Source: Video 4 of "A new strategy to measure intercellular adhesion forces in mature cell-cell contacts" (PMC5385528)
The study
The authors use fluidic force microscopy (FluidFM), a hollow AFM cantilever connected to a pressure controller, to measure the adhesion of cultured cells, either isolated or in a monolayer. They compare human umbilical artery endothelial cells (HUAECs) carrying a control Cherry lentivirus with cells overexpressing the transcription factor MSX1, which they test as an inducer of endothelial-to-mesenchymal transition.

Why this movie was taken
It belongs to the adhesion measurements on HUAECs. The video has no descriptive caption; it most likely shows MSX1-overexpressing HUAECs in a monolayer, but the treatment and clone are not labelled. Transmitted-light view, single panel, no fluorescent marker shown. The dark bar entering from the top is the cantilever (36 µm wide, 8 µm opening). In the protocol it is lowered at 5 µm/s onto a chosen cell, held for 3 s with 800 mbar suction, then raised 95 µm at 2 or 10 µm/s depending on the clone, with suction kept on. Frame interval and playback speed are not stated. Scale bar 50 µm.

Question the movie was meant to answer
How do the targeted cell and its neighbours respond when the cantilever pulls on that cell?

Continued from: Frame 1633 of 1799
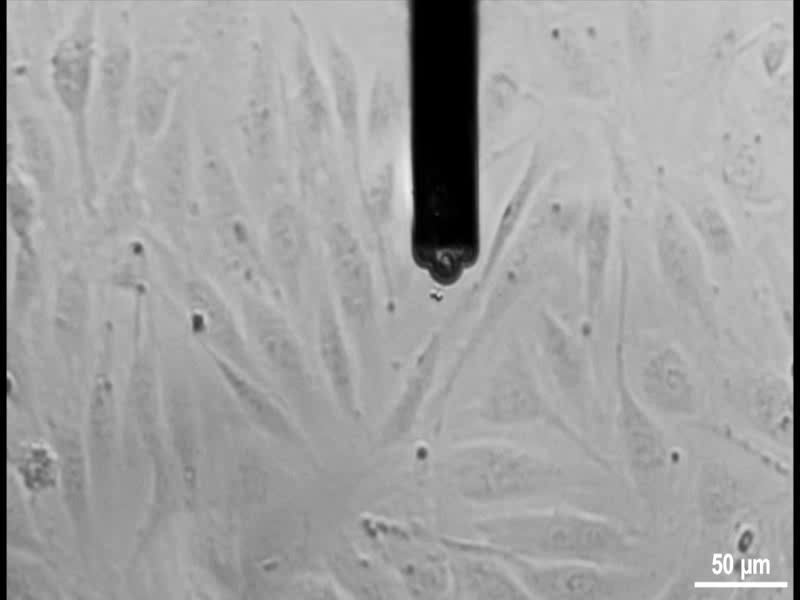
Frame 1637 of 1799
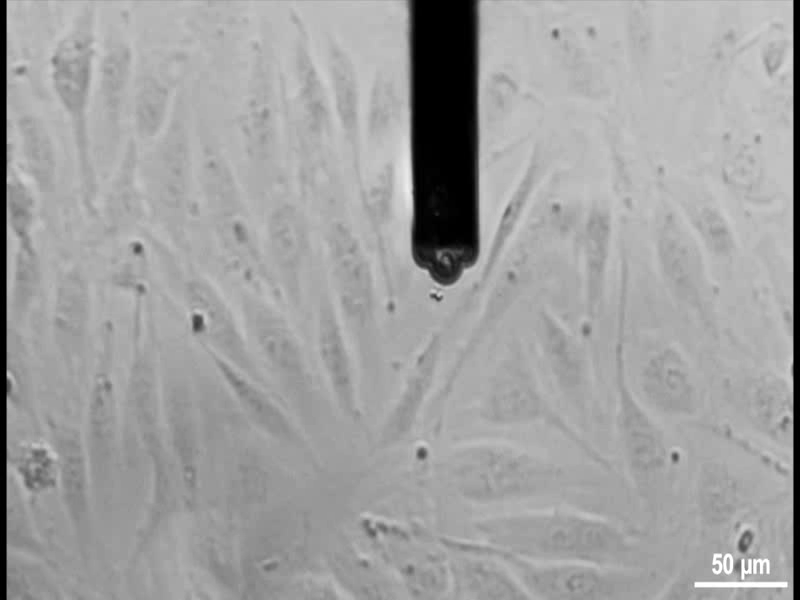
The monolayer did not visibly change over this very short interval. The spindle cells beside and ahead of the tip keep their outlines, nuclei and end points while focus stays steady, so no fast elastic recoil or membrane blebbing is under way. The narrowed long spindle cell and the displaced thin process hold their new shapes, so any quick rebound from losing their neighbour is already over. Slower changes, such as actomyosin contraction or cells spreading into the gap, would normally take minutes and could not show here.

The granule cluster stays just ahead of the tip, neither drawn into the opening nor drifting away, which remains compatible with a tether of membrane or cortex, although none is visible. Most of the target's former body position is still under the cantilever, so whether the whole cell has gone is open.

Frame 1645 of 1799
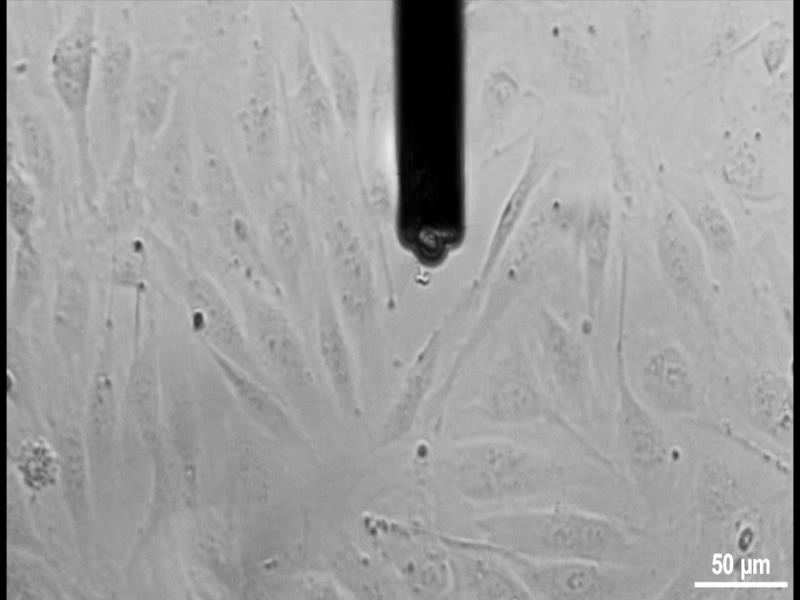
The target cell appears to have come away: as the probe steps back about 12 µm, most of the place where its granular body lay is uncovered and shows only smooth ground. Before the pull this spot was filled with perinuclear granules. Neighbouring cells still show theirs just as clearly, so focus does not explain the loss. Thin membrane remnants on the matrix would not be visible.

The granule cluster travels the same distance with the probe and keeps its place beside the tip, so it is held by a short link of membrane and cortex, or stuck directly to the probe. A loose particle or long slack tether should have lagged behind. The marking around the probe's opening is also less regular than before the pull, perhaps because cell material is held there.

The neighbours do not follow the probe. The long spindle cell stays straight as the probe leaves it, and the thin process on the other side holds its displaced end. Any remaining strand to the layer is therefore slack, very compliant or already broken.

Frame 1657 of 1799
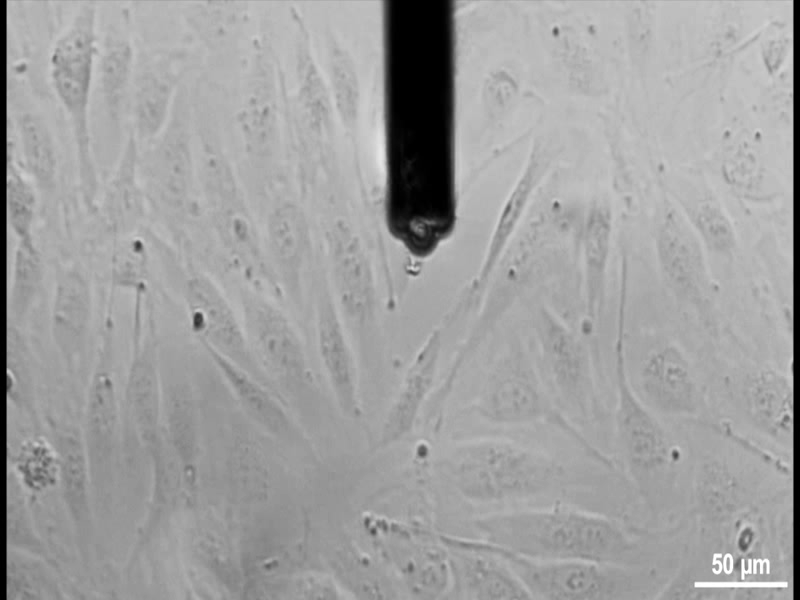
The target's former place is now fully uncovered, and no cell body remains there. After a brief hold the probe retreats about 8 µm and stops, leaving smooth ground between the long spindle cell and the cells on the other side, with none of the granules that filled it before. Whole-cell removal is the simplest reading, although a flattened, featureless membrane remnant cannot be excluded.

The granule cluster moves with the probe and settles almost as soon as the probe does. A narrow stalk now joins it to the tip, which strengthens the case for a short link, probably membrane with some cortex, over a granule carried loosely by flow.

The long spindle cell beside the path stays straight, the thin process on the other side holds its end, and a faint border newly uncovered beside the probe appears unbroken. These cells show no sign of carrying load from the probe, so the captured material is mechanically separated from them.

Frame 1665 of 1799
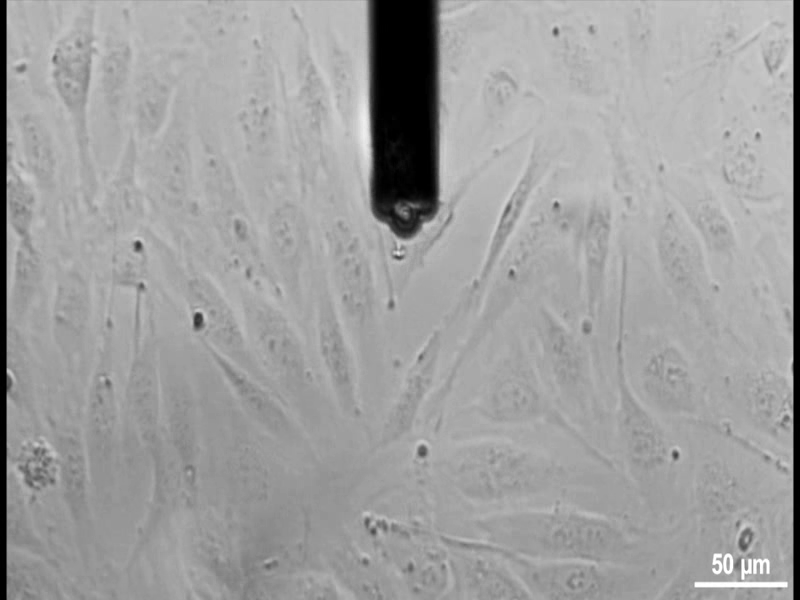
The retreating probe now uncovers the cell that bordered the target on the far side of the gap. As the tip moves steadily about 12 µm back along its diagonal, this neighbour's granular body emerges beside it, with a thickened, irregular edge facing the bare ground. The same granules lay here before the pull, when the cell's edge was soft and blended into the target. So this is a resident cell whose border has been exposed, and not a torn remnant of the target. Its margin may have thickened by drawing back slightly after losing its neighbour, or it may only look sharper because nothing overlaps it any more.

The border stays in place as the probe leaves, so the matrix holds it and it carries no visible load from the probe. The granule cluster again travels with the tip on its short stalk. The long spindle cell and the thin process keep their shape and end points through this step. The smooth ground between the two borders now spans about 20 µm, close to the width of a spindle cell.

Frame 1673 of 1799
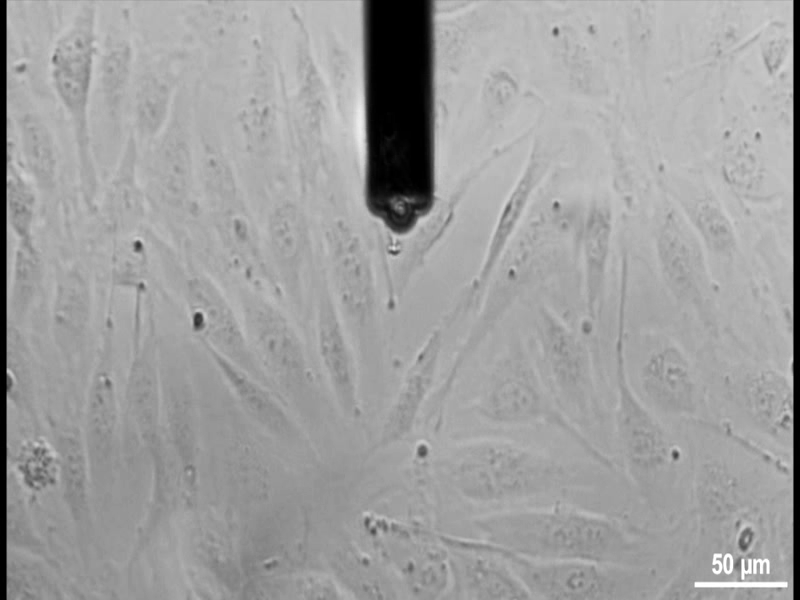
The captured material stays firmly fixed to the probe while the layer below stays still. The tip first holds, then retreats about 4 µm diagonally, and the granule cluster moves with it on the same short stalk, so even a sudden start does not make it lag. The cluster now passes next to, or over, the thin process beside the tip without bending it or shifting its end point. They probably lie at different heights, with no taut link between them.

The neighbour with the irregular border also stays in place, and a little more of it emerges, with granular cytoplasm on the side facing the probe. That is what a flat, living cell still held by its matrix adhesions should look like. The bulge at the tip keeps its outline because it is the probe's own end, so little of the captured cell is visible in this view: the cluster on its stalk and the altered marking at the opening are its only likely traces. The rest may have been drawn into the channel or collapsed against the underside of the probe.

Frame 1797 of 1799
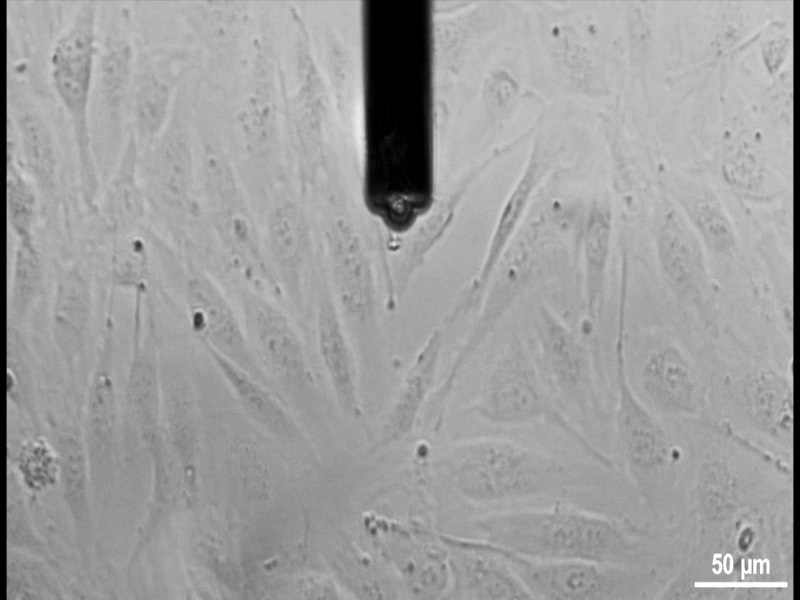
The monolayer stays at mechanical rest to the end of the movie, but it does not look as it did before the pull. With the probe back where it began, the two states can be compared directly. The slender target cell is gone and smooth ground takes its place. The long spindle cell is about 2 µm narrower, because its edge facing the gap has moved inward while its far edge has hardly changed. The end of the thin process lies about 2 µm farther from the gap, and the cells bordering it have sharper, darker edges.

None of these changes grows or relaxes further here, and no cell retracts, blebs or spreads into the gap. The recoil was therefore quick and limited, with matrix adhesions still balancing tension; crawling or closure would need longer.

The granule cluster remains at the now almost stationary probe. It settles about 2 µm closer to the tip and then holds, perhaps because its short stalk shortened elastically, or because residual suction drew it in. How much of the resistance came from junctions cannot be read here; the cantilever's force curve would be needed.

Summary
Each endothelial cell is held by integrin adhesions to matrix and, where junctions persist, by cadherin bonds to neighbours. The mostly spindle-shaped, aligned cells look mesenchymal, consistent with MSX1 but not proof of it. Time is given by frame because the interval is unknown. The layer stays unloaded while the probe's opening is placed over a slender spindle cell's granular body (frames 1–165). The approach then runs to about frame 780, followed by a hold, and the rise lasts from about 957 to 1530. Soon after it starts, the target's edge folds and peels beside the tip. A thin neighbouring process is drawn about 1 µm toward the target, then springs back near frame 1105. A granule ahead of the tip is drawn roughly 40 µm to the probe (about 1100–1510) and later travels with it on a stalk. As the probe withdraws (1645–1665), smooth ground appears where the target lay. A whole cell probably came away, its neighbours changed shape slightly, and the rest of the layer held.

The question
Largely answered for movement, not for force. The targeted cell peels from its edge and probably detaches whole: its granular body is absent once uncovered, while distant cells look unchanged. Release of the cell body itself was hidden by the cantilever. The neighbours stay attached and respond only next to the target. The thin process is tugged, released and left about 2 µm farther from the gap. The long spindle cell on the other side looks altered from about frame 1070 and ends about 2 µm narrower, its edge moving only on the gap side. These changes are finished by the time focus returns and do not grow afterwards. The pull therefore reached at least one neighbour, but unlabelled light cannot show whether VE-cadherin junctions, overlapping membrane or shared matrix carried it.

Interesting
First, the thin process is loaded slowly and released fast, as if one link to the target broke. Moderate confidence, because the movement is about 1 µm and the layer was blurring, but landmarks farther away did not do the same. Test by imaging VE-cadherin and membrane during the pull and aligning the release with steps in the force curve; calcium chelation should remove the tug if cadherin carries it.

Second, the long spindle cell narrows on its gap side only. Losing a neighbour may release junctional tension and let actomyosin shorten it; alternatively, the lifted cell had overlapped it. High confidence in the change, low in the cause. Test with actin and junction reporters, with and without blebbistatin.

Third, almost none of the captured cell is visible: the bulge at the tip is the probe's own shape, leaving a granule cluster on a stalk and altered marking at the opening. The cell may have collapsed against the probe or entered its channel. High confidence that the cluster is attached, low that the stalk is membrane. Test with a membrane dye and side-view imaging, and stain the exposed ground for integrin or membrane remnants, since such remnants would change what the adhesion force means.

